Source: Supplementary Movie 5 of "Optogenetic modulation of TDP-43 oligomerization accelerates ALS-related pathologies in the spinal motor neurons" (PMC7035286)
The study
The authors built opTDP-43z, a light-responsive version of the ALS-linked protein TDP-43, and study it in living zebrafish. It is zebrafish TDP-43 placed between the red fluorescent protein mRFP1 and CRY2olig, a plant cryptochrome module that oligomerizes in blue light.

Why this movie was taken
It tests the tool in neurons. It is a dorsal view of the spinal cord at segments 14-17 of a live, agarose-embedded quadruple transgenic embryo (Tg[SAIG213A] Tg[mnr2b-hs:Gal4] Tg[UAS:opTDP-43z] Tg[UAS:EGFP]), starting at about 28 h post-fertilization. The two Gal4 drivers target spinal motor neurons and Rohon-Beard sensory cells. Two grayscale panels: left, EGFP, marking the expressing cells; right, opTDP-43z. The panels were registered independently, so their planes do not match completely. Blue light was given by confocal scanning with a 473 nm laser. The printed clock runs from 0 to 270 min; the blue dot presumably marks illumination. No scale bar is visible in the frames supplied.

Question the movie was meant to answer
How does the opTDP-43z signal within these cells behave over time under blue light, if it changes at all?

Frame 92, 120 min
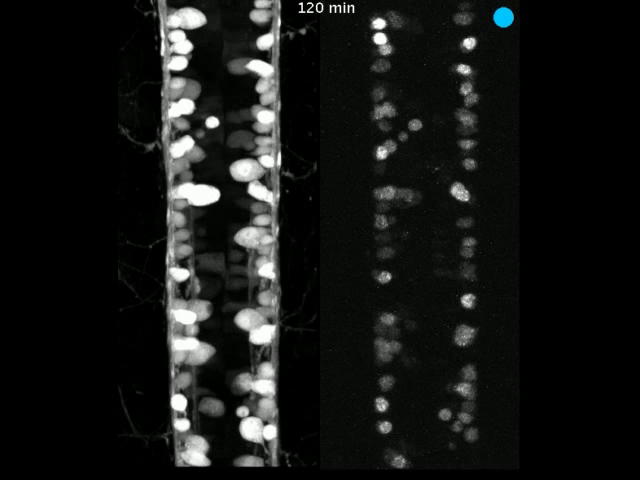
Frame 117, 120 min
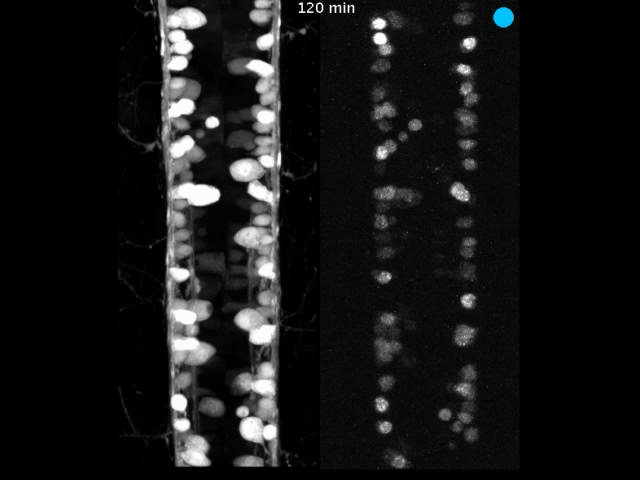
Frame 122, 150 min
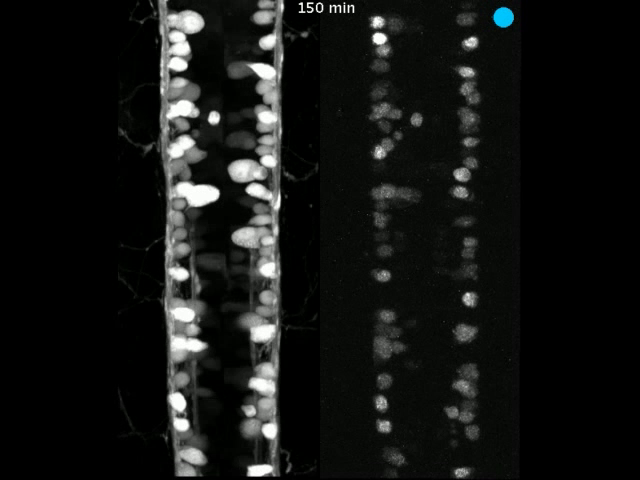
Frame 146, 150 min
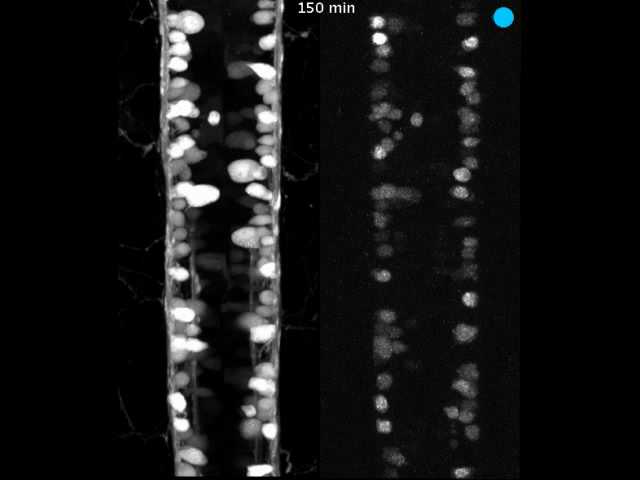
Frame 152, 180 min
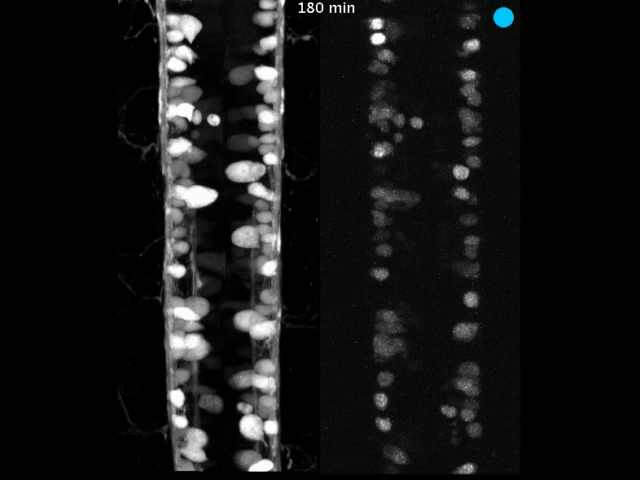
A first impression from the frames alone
OpTDP-43z goes from compact nuclear bodies to diffuse, soma-wide signal without visible foci. Seen: profiles are compact to 90 min, then widen and dim. The medial mid-cord profile reaches about 2.5 times its starting area and matches its EGFP soma by 210-270 min. EGFP somata do not widen and no convincing foci form in intact cells. Inference: oligomerization hinders import or traps shuttling and newly made protein in cytoplasm, giving mislocalization before or without visible aggregation. Bleaching would dim profiles but not widen them.

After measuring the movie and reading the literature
Light makes nuclear TDP-43 spread through neurons
Under blue light, a light-sensitive form of the ALS protein TDP-43 spreads over hours beyond the nucleus in many, but not all, neurons of a live zebrafish without forming obvious clumps, which is the result the source paper itself reports.

In the dark, opTDP-43z sits in neuronal nuclei. The first reader saw it spread through the soma after about 90 min of blue light, with no clear foci. That is correct for most traced cells, and is the result for which the movie was published.

What the movie cannot test comes first: it has no nuclear marker, unlit sibling, or translation or transport block. It shows profiles widening in one fish, not by itself a cytoplasmic location or a cause.

The movie holds ten separate images, each repeated for about 30 frames. Of 23 profiles linked through all ten, 15 widened more than 1.25-fold, 5 at least 2-fold, and 4 did not widen; 32 of 55 starting profiles could not be linked. In the medial soma, half-maximum area was flat through 90 min (179 to 189 px) and reached 410 px at 270 min, while its EGFP area was 503 px at the start and 502 px at the end. Soma filling was measured only there.

Integrated signal fell about 31%, partly bleaching perhaps. Saturation early in the movie can distort some areas, yet profiles with almost no saturation also doubled. EGFP edges softened only slightly, so focus is not enough. Texture and peak-to-median contrast did not rise; strong spots fell from 100 to 45, whereas the same detector rose in Movies 3 and 4, where puncta are visible. Against this, weak-spot counts rose from 154 to 212, so faint foci are not excluded. A direct intensity reading at the medial cell edge was not monotonic and gave no support.

The authors ran the reader's refutation test. A histone marker shows signal beyond the nucleus (Fig 3e). The shift was quantified in 32 cells and reverses in the dark, and EGFP-TDP-43z stays nuclear (Fig 4). Epithelium and differentiated muscle do not respond. The text, citing this movie, gives the 90 min delay, the filling of the EGFP area and the lack of foci.

Mislocalization without strong visible foci is therefore supported. Blocked import or trapping of shuttling and new protein is inference. Published work finds that TDP-43 exits by size-limited diffusion and is held by RNA-bound assemblies, so failed re-import, trapping or lost RNA binding are all plausible. The paper argues only against a global shutdown, and its model draws import without testing it.

Verdict: real, already in the source paper, low interest.

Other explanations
1. Bleaching plus display scaling: probably explains part of the dimming; 9 of 23 traced profiles had over 10% of pixels near saturation early, which can distort their areas. But strong widening also occurs in profiles with little or no saturation (e.g. 106 to 224, 130 to 274 and 137 to 287 px). As sole cause, about 3%.
2. Defocus, drift or overlap: some widening may be this, but 13 of 21 isolated profiles widened and EGFP area and sharpness barely changed. As sole cause, about 3%.
3. Nuclear swelling or development: not excluded by the movie alone; Fig 3e and the dark reversal argue against it. About 1%.
4. Newly made protein held in cytoplasm rather than exit of old protein: a mechanism within the best explanation, open. Integrated signal in the medial region rose from 14.2k (180 min) to 19.0k (270 min), but neighbour separation and depth may cause that.

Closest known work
PMC7035286 (opened; the nearest): same movie, cells, timing, soma filling and absence of foci, with nuclear marker, dark reversal and controls. Left as new: only my per-cell count of uneven response in this fish; the paper's Fig 4b scatter already shows wide variation between cells. Import block and trapping of new protein are not tested.
PMC8012537 (passages opened): review by the same group restating the results.
PMC12001655 (passages opened): opto-hTDP-43 with Cry2olig in C. elegans neurons also leaves the nucleus under blue light, but forms condensates in nucleus, cytoplasm and neurites.
PMC10931518 and PMC5935693 (passages opened): TDP-43 leaves by size-limited passive diffusion and is retained by RNA-bound assemblies; bears on mechanism, no light-driven spread.
PMC5935713 (abstract only): export independent of XPO1.

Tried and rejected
Nearest-peak tracking of single seeds jumped between neighbours and was replaced by mutual-nearest-neighbour linking, which kept 23 of 55. Medial-cap intensity was non-monotonic (26, 25, 16, 21, 28, 26, 26, 36, 27, 17), and so does not by itself show a cytoplasmic rise; the panels are registered independently and the opTDP-43z cell drifts, so it was not used. Three of the four non-widening profiles kept or gained peak brightness (ratio 1.02-1.40) and the fourth fell to 0.54; one is near saturation, and whether the others are a different cell state was not pursued because links are automatic. A round dark patch in the medial signal at about 210-270 min might be nucleus, vacuole or a gap; not interpreted. The absolute spot threshold is confounded by dimming.

